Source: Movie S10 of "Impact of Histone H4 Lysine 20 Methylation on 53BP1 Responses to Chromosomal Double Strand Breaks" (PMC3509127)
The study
The authors use a focused multi-photon laser to make DNA breaks in a tiny volume of the nucleus of living mouse embryonic fibroblasts, film the repair protein 53BP1, and test whether enzymes that methylate histones influence its behaviour.

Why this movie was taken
It is the combined-loss condition. The cell lacks both Suv4-20h1 and Suv4-20h2, two histone H4 lysine 20 methyltransferases, and was treated with siRNA against a third methyltransferase, WHSC1. Grey signal is mCherry-F53BP1, a tagged 53BP1 fragment containing its chromatin localization domains, seen by epifluorescence. There is one panel, showing a nucleus. The laser (780 nm, 25 mW average, 5 s exposure) is fired after two pre-damage images. The clock (min:sec) runs from -00:40 to 20:30; zero is presumably the laser exposure. The paper gives frame intervals of 10 or 30 s for its movies. The white square is not explained; it probably marks the targeted or measured region. Scale bar 10 µm.

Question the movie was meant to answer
In cells without these methyltransferases, does the distribution of the 53BP1 fragment change after local laser damage, and if so where, when and how much?

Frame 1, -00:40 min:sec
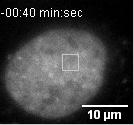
The mCherry-tagged 53BP1 fragment is spread through the whole nucleus of this undamaged fibroblast, with no focus inside the square, which probably marks the laser target. 53BP1 is a chromatin-binding repair protein. From other work, a double-strand break activates ATM, which phosphorylates H2AX; MDC1 then recruits the ubiquitin ligases RNF8 and RNF168, and 53BP1 gathers on the flanking nucleosomes within minutes. Its tandem Tudor domain grips dimethylated H4K20, while a neighbouring motif reads ubiquitinated H2A.

Suv4-20h1 and h2 make most H4K20 di- and trimethylation, and WHSC1 has been proposed to add methylation near breaks. This cell lacks the first two and has WHSC1 knocked down, so the experiment asks whether the fragment can still collect at damage when its methyl mark should be scarce. How much mark remains cannot be seen here.

For now the fragment is nuclear, with little signal outside, and moderately uneven. It is sparser in several patches, probably nucleoli, and slightly denser in a few small spots away from the square. Those spots could be spontaneous damage or just local chromatin density; one frame cannot tell. This is the baseline: any recruitment should appear as a local gain at the target, drawn from this dispersed pool.

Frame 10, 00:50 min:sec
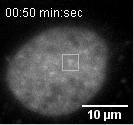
The 53BP1 fragment may be starting to collect at the laser target within the first minute. At clock zero the square's interior loses about 30% of its signal, and the bleached patch matches the square, which supports zero as the exposure and the square as the targeted area. The rest of the nucleus drops by about 5% in the same step, probably because mobile fragment passes through the beam during the 5 s exposure. The target is about three-quarters refilled by 20 s and back to its earlier level relative to the nucleus by 30-40 s, probably as unbleached fragment diffuses in. At 40 s its centre is slightly denser than before damage, and by 50 s a faint patch about 1 µm wide sits there.

The patch is still only as strong as the brightest spot elsewhere, so it needs to persist and grow before it counts as recruitment. If real, it suggests that the fragment can begin binding without normal Suv4-20h activity and with WHSC1 knocked down, perhaps through residual H4K20 methylation. A short lag would fit upstream signalling modifying the chromatin first; after ion irradiation in HeLa cells, 53BP1 foci lag by about 77-160 s (PMC3408406). Refilling overlaps the earliest binding here, so the exact onset is uncertain. After the step at zero, the nuclear pool fades only slowly, more likely from imaging bleaching than depletion by so small a patch.

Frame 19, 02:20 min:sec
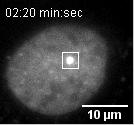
The cell is now clearly recruiting the 53BP1 fragment to the damaged chromatin, which confirms the tentative patch at 50 s. The patch is already the densest site in the nucleus by 01:00, and by 02:20 it is a compact focus with a saturated core about 1.4 µm wide. The steepest visible gain comes between 00:50 and 01:20. From 01:20 the centre is saturated, so later brightness cannot be read there and the apparent slowing need not be real; saturation may also exaggerate the widening.

The delay and then rapid rise fit a signalling cascade that first creates binding sites, probably RNF168-ubiquitinated H2A, which then capture freely diffusing fragment. The small spots elsewhere do not grow, so the response is local.

Loss of both Suv4-20h enzymes plus WHSC1 knockdown therefore does not block recruitment here. H4K20 monomethylation, which Set8 makes (PMC8897848), or remaining dimethylation could still engage the Tudor domain, and knockdown may be incomplete. One cell cannot exclude a change in rate.

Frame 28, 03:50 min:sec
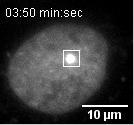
The damaged chromatin keeps gathering the 53BP1 fragment. The saturated core widens from about 1.4 to 1.8 µm without a sudden step, and the unsaturated signal around it also brightens: the halo about 2.4 µm from the centre roughly doubles above its nuclear background. More fragment is therefore probably accumulating even though the core cannot report it. In other cells, γH2AX and ubiquitin marks spread along chromatin beside a break and create further binding sites. Here, though, the widening may be partly blur from a brighter, out-of-focus source, so spreading is not proven.

The focus stays single and compact while the nucleus shifts by a few tenths of a micrometre. The square, which marked the bleached target at clock zero, moves with it, so it is probably a region recentred on the damage. Small spots elsewhere become less distinct around 03:20 and none grows, which keeps the response local; bleaching, a focus change or slight depletion of the pool could explain their fading. Accumulation is therefore sustained, as well as started, despite the combined methyltransferase loss.

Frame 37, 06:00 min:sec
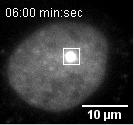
The damaged chromatin is still gaining 53BP1 fragment at six minutes. The saturated core widens from about 1.8 to 2.1 µm, with no sudden step, and the halo around it grows by about 80%, at much the same rate per minute as in the previous interval. Known cascades keep ubiquitinating flanking nucleosomes for many minutes, so new binding sites probably still form faster than bound fragment is lost. In other cells 53BP1 exchanges at foci, so this would be a net gain from the mobile pool. Saturation still hides the core's true brightness, and blur could inflate its width.

The rest of the nucleus dims slightly, which fits both bleaching and modest withdrawal into the focus. By 06:00 several small spots are distinct again, including one near the nuclear centre, nearly 5 µm from the target. This spot was already the brightest in the nucleus before damage, so the laser did not cause it. Its return weakens depletion as the reason the spots faded earlier and points to focus or chromatin movement. They remain far weaker than the target, so strong accumulation stays local, with no plateau yet evident despite the combined loss.

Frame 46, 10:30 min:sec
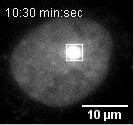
The damaged chromatin still gains 53BP1 fragment past ten minutes, with no clear slowing. The saturated core widens from about 2.1 to 2.8 µm without a sudden step, roughly 0.15 µm per minute as in the previous interval, and the halo beyond the square grows at a nearly steady rate. The cascade probably still adds binding sites, or existing sites are still filling, faster than fragment is released; clipping could hide how much fragment the core gains.

Spreading of chromatin marks could contribute to the wider halo, but out-of-focus light from a brighter source is at least as likely, so width is not a direct measure of the modified domain.

The nucleus drifts by about 1 µm, mostly after 08:00, and the focus travels with it, as expected if the fragment is held on chromatin. Small spots elsewhere blur again and none grows into a second focus. The combined methyltransferase loss therefore has not caused early release here, though a milder effect would need a control.

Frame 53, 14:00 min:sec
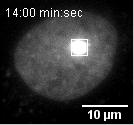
The damaged chromatin is still a net sink for the 53BP1 fragment at 14 minutes. The saturated core widens only from about 2.8 to 3.1 µm, nearly filling the square, so its edge now advances at about half the earlier pace, less than 0.1 µm per minute. The halo, which is not saturated, keeps brightening at about the same rate as before. A clipped spot widens less and less as its true brightness rises, so the slower edge need not mean slower binding, and there is no plateau. Continued ubiquitination of flanking nucleosomes could still be adding binding sites, though glare from the brightening core forms at least part of the halo.

The nuclear pool dims slightly, through bleaching, withdrawal into the focus, or both. The nucleus drifts by about 1.5 µm and carries the focus with it, so the fragment stays anchored to the damaged region. No second focus forms. Faint spots become clearer outside the nucleus, possibly cytoplasmic vesicles brought into focus, and have no evident link to repair. Retention thus remains robust despite the combined methyltransferase loss.

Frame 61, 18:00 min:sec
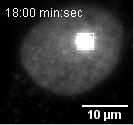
The damaged chromatin is still accumulating 53BP1 fragment at 18 minutes, with no sign of release. The saturated core now widens very little, from about 3.1 to 3.2 µm, and fills the square, but the unsaturated halo around it brightens by about a third at its earlier pace while the pool fades. Binding and release have therefore not visibly balanced. New binding sites may still be forming, or existing ones slowly filling; because the core is clipped and glare feeds the halo, the movie cannot separate these.

The nucleus drifts nearly 2 µm and the focus moves with it by about the same distance. At 17:30 the focus overhangs the square, then is recentred by 18:00, so this is the square lagging behind rather than damaged chromatin moving within the nucleus.

The nuclear pool dims slightly further. The small spot near the nuclear centre persists without growing and keeps its distance from the focus, nearly 5 µm. It predates the laser and may be older damage or dense chromatin. The combined methyltransferase loss thus still permits sustained, local retention.

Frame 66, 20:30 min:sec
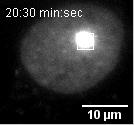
The damaged chromatin still holds its dense load of 53BP1 fragment at the end of the movie and is probably still adding to it. The saturated core barely widens, from about 3.2 to 3.3 µm, which alone would suggest a plateau. The unsaturated halo, however, brightens by another 10-15% above its nuclear background, at nearly the same rate per minute as before, even though the pool that supplies it keeps fading. A balance between binding and release is therefore not evident by 20:30, although glare and focus could affect the halo.

The nucleus shifts by a few tenths of a micrometre and the focus largely follows. The focus again overhangs the square, probably because the tracked region lags. The spot near the nuclear centre persists without growing, and no second focus forms.

In this cell, then, the fragment redistributes locally within about a minute of damage and is retained for over 20 minutes. Normal Suv4-20h and WHSC1 activity is therefore not strictly required, probably because residual H4K20 methylation and ubiquitinated H2A suffice. Whether the loss alters rate or amount needs matched controls and unsaturated measurements.

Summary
Double-strand breaks start a signalling cascade (ATM, γH2AX, MDC1, RNF8 and RNF168, known from other work) that modifies nearby nucleosomes. 53BP1 then binds them by reading methylated H4K20 and ubiquitinated H2A (PMC5426901). Before damage, the 53BP1 fragment is spread through the nucleus with no focus at the target. At clock zero the target loses about 30% of its signal and the rest of the nucleus about 5%, probably from laser bleaching; the target is mostly refilled by 20 s and fully by 30-40 s. A faint patch appears by 40–50 s, rises most steeply from 00:50 to 01:20, and is the densest site by 01:00. Its centre saturates from 01:20. The saturated core widens from about 1.4 µm at 02:20 to 2.1 µm at 06:00, 3.1 µm at 14:00 and 3.3 µm at 20:30, ever more slowly, but the unsaturated halo around it brightens at a nearly constant rate throughout. New binding sites probably form and capture mobile fragment, although glare contributes to width and halo. After the laser step the rest of the nucleus loses about a further third of its signal, through bleaching, withdrawal into the focus, or both; a companion cell that forms no focus loses about a quarter over a similar number of images, so bleaching could explain much of it. The focus stays single and is retained to 20:30.

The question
Yes, the distribution changes in this cell. The fragment gathers only at the laser target, detectably by 40–50 s and unmistakably by 01:00–02:20, and remains there at 20:30. The contrast between -00:40 and 02:20 shows recruitment; 06:00, 14:00 and 20:30 show retention and probably continued gain.

The movie answers where and when clearly, but how much only partly, because the core saturates from 01:20. Combined Suv4-20h loss and WHSC1 knockdown therefore does not abolish recruitment here. In the companion movies of control-siRNA wild-type cells the focus first shows at about 1.5–2 min, and in a WHSC1-knockdown wild-type cell at about 1 min, so this cell shows no obvious delay; these are single cells, some imaged only every 30 s. The movie does not show that H4K20 methylation is dispensable, since residual mark and knockdown efficiency are unseen. Any effect on rate or amount needs matched controls and more nuclei.

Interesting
First, the patch appears after a lag of roughly 40 s, as the bleached target finishes refilling. Diffusion is therefore probably not limiting, and making binding sites may be, but refilling could hide binding before about 30 s. I am moderately sure. Other work also finds a lag for 53BP1, of about 77–160 s after ion irradiation (PMC3408406). ATM inhibition or RNF168 depletion should delay or abolish the rise; unsaturated imaging would time it.

Second, a small spot near the nuclear centre was the brightest in the nucleus before the laser and is still recognisable near the end, but never grows. It could be older damage with few binding sites, or dense chromatin. My confidence in either is low. Imaging γH2AX and DNA in the same nucleus would separate them.

Third, the nucleus drifts by a little over 5 µm from 02:20 to 20:30, and the focus moves with it by a similar distance, while staying nearly 5 µm from that spot. This fits damaged chromatin held in place within the nucleus, fairly surely, at this resolution. Whether the cell migrates or the stage drifts is unclear. Fiducial beads and tagged chromatin landmarks would test both, and show any small motion of the focus within the nucleus.

